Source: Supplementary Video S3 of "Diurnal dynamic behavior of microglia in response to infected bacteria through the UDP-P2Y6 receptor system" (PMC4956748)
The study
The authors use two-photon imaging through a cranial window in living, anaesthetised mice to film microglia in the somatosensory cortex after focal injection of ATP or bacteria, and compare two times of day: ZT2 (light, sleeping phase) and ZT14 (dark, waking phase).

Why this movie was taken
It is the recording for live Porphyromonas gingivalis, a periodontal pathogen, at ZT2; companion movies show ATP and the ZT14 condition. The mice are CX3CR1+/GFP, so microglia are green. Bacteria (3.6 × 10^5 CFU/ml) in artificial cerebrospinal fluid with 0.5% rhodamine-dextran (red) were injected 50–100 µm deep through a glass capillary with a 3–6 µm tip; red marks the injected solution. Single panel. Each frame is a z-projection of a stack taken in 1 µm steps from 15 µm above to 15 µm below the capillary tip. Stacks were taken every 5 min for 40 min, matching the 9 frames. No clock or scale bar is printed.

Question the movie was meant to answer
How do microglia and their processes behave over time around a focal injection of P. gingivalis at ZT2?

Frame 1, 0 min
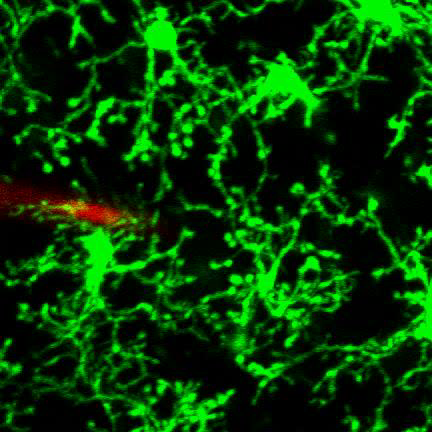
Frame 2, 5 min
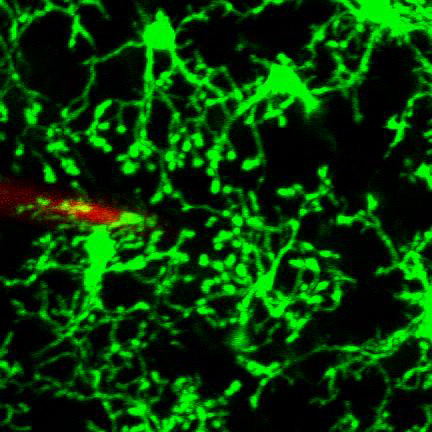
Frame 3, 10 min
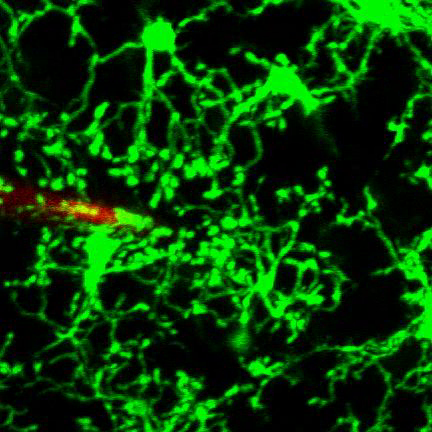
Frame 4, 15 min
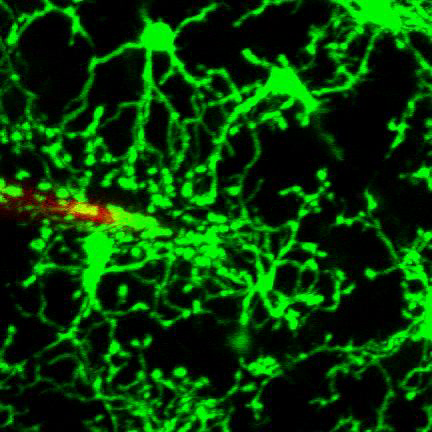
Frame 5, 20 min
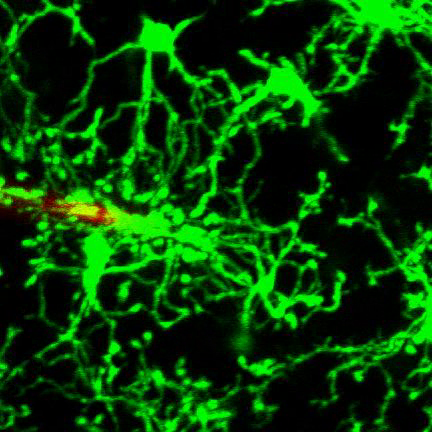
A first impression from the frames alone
The flank beside the nearest soma is covered last. Seen: the adjacent soma almost touches the shaft, yet its rear flank is still patchy at 40 min. The opposite flank, served by cells that start farther away, becomes a dense band by about 30-35 min. Inference: distance to the cue does not predict coverage. The nearest cell may have spent its limited process pool on the mouth cap, its soma may block other cells' processes, or territorial exclusion may keep neighbours out of its sector. That would make barrier gaps depend on cell layout.

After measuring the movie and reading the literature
Near-cell side fills later, only behind the soma
In one recording, immune-cell branches covered the side of an injection needle facing away from the nearest cell body about 20-25 minutes sooner than the rear part of the near side, but further forward the near side filled first, and neither cell distance nor early branch supply reliably predicted coverage across four movies.

Two tests limit this report. Early process supply did not predict which flank ended better covered (15 of 28 segments), and soma distance gave no secure answer either (23 of 33 segments with frame-1 somata, but p = 2/16 over four movies, and 19 of 33 with frame-9 somata). Tests of cause, namely z-sections, ablation and multicolour labelling, cannot be run here.

What is seen: the first reader said that the side of the capillary beside the nearest microglial soma is covered last. Behind that soma, in this one injection, it is. The far flank reaches 0.37 covered at 15 min and 0.72 at 35 min; the near flank is at 0.08 and 0.31, reaching 0.40 at 40 min, a lag of about 20-25 min. The near soma is about 4 µm from the axis and the visible somata across it are 32-39 µm away.

It is not true of the whole flank. Ahead of the soma the near side fills first, 0.72 against 0.35 at 15 min, and the sides then even out. The gap at 40 min depends on where the axis is drawn, nearly vanishing with a 3 px shift and reversing with 5 px. The near flank was still filling when the movie ended. So there is a delay in one sector, not a proven lasting hole.

The cause is untested. Bulbous tips fill the upper rear field early and move onto the shaft, while much of the lower-left field never holds any process. Uneven arrival of tips from different cells is my preferred reading at about 40%, but both rear fields began equal. Spending of the near cell's processes on the mouth cap has mixed evidence: green in the strip beside the shaft dips as the cap forms, yet area farther out rises. Blocking by the soma is not excluded. Projection may explain part of the late gap.

The companion movies are inconclusive. S1 and S2 lean the reader's way with frame-1 somata, S1 loses it when later somata are used, and S4, the other P. gingivalis movie, gives 4 of 8.

The paper shows this recording in Fig. 2g-i and measures only total response within 40 µm. The nearest opened work measures coverage of an implanted probe over days. Uneven encapsulation is ordinary; the timing by flank in one injection is all that is new, and interest is low.

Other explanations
1. Projection or optics, about 20% as main cause: the shaft dims and broadens to the rear; the 40 min gap vanishes with a 3-5 px axis shift. Against: the 30 min difference survives 3 px and advancing tips are visible above. Needs z-sections, not available.
2. Near cell spends its processes on the mouth cap, about 13%. For: the cap goes from 0.14 to 0.53 in 5 min and 0.97 by 20 min; mean green in the near rear strip (5-11 px, s 40-75) dips 56 to 45 in the first 5 min, and 63 to 39 over 10 min at 11-19 px. Against: rear-lower area farther out rises 400 to 697 px by 20 min. Needs single-cell labelling.
3. A close soma blocks or excludes neighbours, about 12%. For: 23 of 33 segments with frame-1 somata. Against: p = 2/16, gone with frame-9 somata, S4 4 of 8, and the near side just ahead of the soma fills first. Needs ablation or multicolour labelling.
4. One-sided cue, about 5%: red profile near-symmetric, but dextran does not report the nucleotide cue.
5. Other or mixed, about 10%.

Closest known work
Nearest opened: PMC11217463 (passages): two-photon microglial coverage of an implanted probe as percent area, with toward/away process indices. Same kind of measurement; differs in silicon probe, days not minutes, no near- versus far-cell flank in the passages read. 
PMC4956748 (opened): same recording, whole-area response only. 
PMC4424843 (opened, one passage): the ring of microglia nearest a laser lesion always sends processes, second-ring cells do not. 
PMC13476746 (opened, passages): closest cells respond early with processes but do not migrate far. 
PMC12157663 (abstract only): microglial tiling, a lead only.
Left as new: only the flank-by-flank timing in this one injection. Searches found no paper reporting it; they cover titles and abstracts of open papers.

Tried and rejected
Drift, splicing and repeats: too small. Threshold: no change of sign at 30 min on the fitted axis. Axis placement: matters at 40 min. Excluding persistent soma pixels kept the result. Supply as predictor: failed. Soma distance as predictor: pooled rho 0.47, p 0.01 over 28 segments was not trusted because segments share somata; by movie p = 2/16, and it is lost with frame-9 somata. My first-draft statement that companion movies do not lean the reader's way was wrong for frame-1 somata and is withdrawn. Green saturates, so area and not intensity was used for coverage. Cell-by-cell tracing not possible in one-colour projections.

